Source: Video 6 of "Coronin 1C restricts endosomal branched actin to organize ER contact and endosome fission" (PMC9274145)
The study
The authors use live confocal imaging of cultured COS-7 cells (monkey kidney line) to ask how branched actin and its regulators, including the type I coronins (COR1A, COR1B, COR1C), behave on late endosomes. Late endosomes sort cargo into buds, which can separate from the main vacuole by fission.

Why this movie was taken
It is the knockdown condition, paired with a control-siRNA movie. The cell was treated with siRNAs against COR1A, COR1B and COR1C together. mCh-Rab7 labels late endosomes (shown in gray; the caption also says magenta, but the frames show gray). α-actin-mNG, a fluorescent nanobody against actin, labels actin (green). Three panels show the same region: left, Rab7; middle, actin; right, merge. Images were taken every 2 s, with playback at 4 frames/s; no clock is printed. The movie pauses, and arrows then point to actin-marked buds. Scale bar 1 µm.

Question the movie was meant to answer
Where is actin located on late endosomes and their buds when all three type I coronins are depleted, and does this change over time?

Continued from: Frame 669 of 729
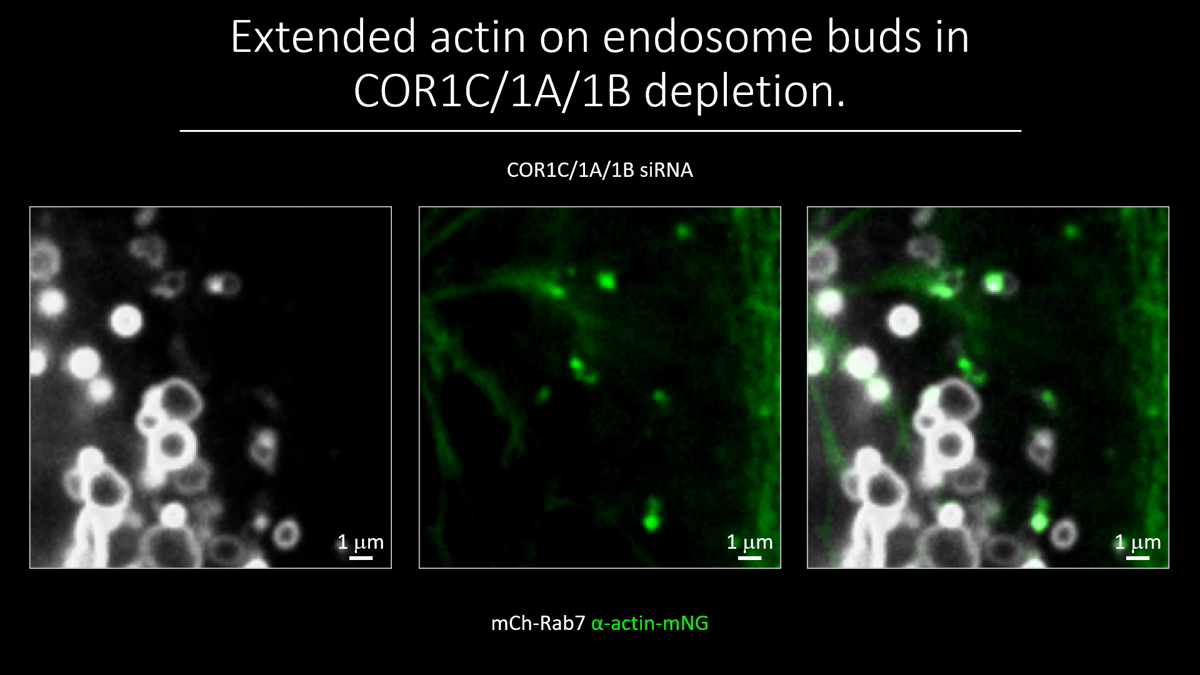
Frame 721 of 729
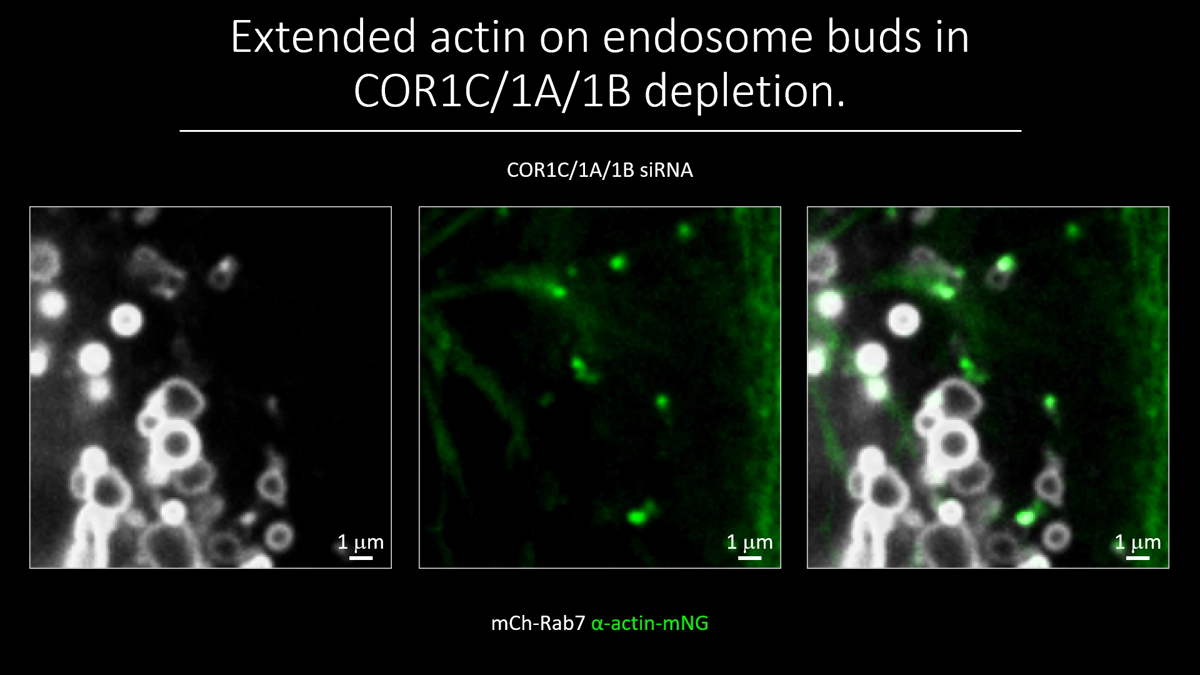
The small endosome near the cable junction still carries its actin coat as the bud swings from beside the vacuole to above it, then tips past upright. Actin and bright Rab7 turn together. The same bud has stayed on this vacuole from the start to the end of the recording, about two minutes, so it never underwent fission in view.

The long-coated bud rotates until its weaker actin bead points at the dimmer endosome, which moves in close. The spacing to the brighter endosome widens from about 1.3 to 1.7 µm, weakening the steady-tether reading and leaving parentage open. The small Rab7 endosome pressed against the dimmer one loses its outline as that vacuole becomes a teardrop; fusion, overlap or defocus could explain this. Its tail points toward the bud left behind early on, whose actin brightens, but a gap remains.

The later part is a held final image, so its stillness says nothing about actin stability. Overall, actin spans all or most of several buds and stays patchy on others, such as the faint tubule below the junction. Slow debranching without type I coronins could explain the long coats, but that needs the control, and scission was never resolved.

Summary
Late endosomes sort cargo into buds. From other work, WASH and Arp2/3 build branched actin on these buds, and coronin 1C helps branched networks disassemble (PMC8193582). The recording holds 60 images at 2 s intervals, about 118 s; frames 203–457 and 693–729 are held images.

At frame 1, Rab7-lined vacuoles mostly lack continuous rim actin, and patches mark bud-like structures. A coated structure makes a roughly 3 µm run by frame 37 (10 s). The brighter round endosome leaves its first coated bud behind (1.5 to 3.7 µm apart, frames 75–121; the two never rejoin). It then meets a second coated structure already lying between the vacuoles. The mobile structure probably becomes the lower of two rods at frame 203 (54 s), and the rods join end to end at frame 481. Their combined coat persists as an L at frame 541, then becomes tapered or beaded. The bud on the small endosome near the cable junction stays attached throughout, and its actin lengthens at frames 165–203. Scission is never resolved.

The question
After depletion, actin lies mainly on buds and can cover most of their visible length. On the small endosome's bud it grows from about 0.5 to 1.1 µm (frames 165–203) and is still about 1.1 µm at frame 541, though a bare Rab7 tip often remains. Actin spans all of the junction bud (up to about 1 µm), with some cable signal. In the paired control movie, actin stays a dot of about 0.3–0.4 µm at the neck of one bud, with Rab7 extending bare beyond it. The location difference therefore fits depletion, but it compares a few selected buds at different magnifications. The time question is only partly answered: bud rotation or focus could explain much of the lengthening and shortening, and filament turnover is not measured. The on-screen title is not independent evidence.

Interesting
1. A coated structure that probably arrived by a long run gains a Rab7 link to a vacuole (frames 195–203), then joins a second coated structure (frame 481). This could be carriers docking or fusing, or buds on unresolved necks. The contacts are fairly certain; identity through a dim stretch near frame 121 is probable; fusion and parentage are unknown. Fast volumetric imaging with membrane and ER markers, plus correlative electron microscopy, could decide.

2. Actin tapers about 0.7 µm beyond bright Rab7 at frame 639, then gathers into a second bead by 669. It might coat Rab7-poor membrane, suggesting a separate sorting domain, or form a tail. A faint Rab7 trace makes tilt possible. Confidence is low to moderate. A general membrane marker with retromer or WASH labels could test this.

3. Stress-fibre-like cables at the junction lose about 70% of their signal by the end, while an actin band at the far edge of the region roughly doubles, bud coats remain bright and total Rab7 is steady. Uniform bleaching cannot explain the gain. Cortical actin might be remodelling, but focus drift could contribute. I am confident of the intensity change, not its cause. Z-stacks, control cells and coronin rescue would test it.

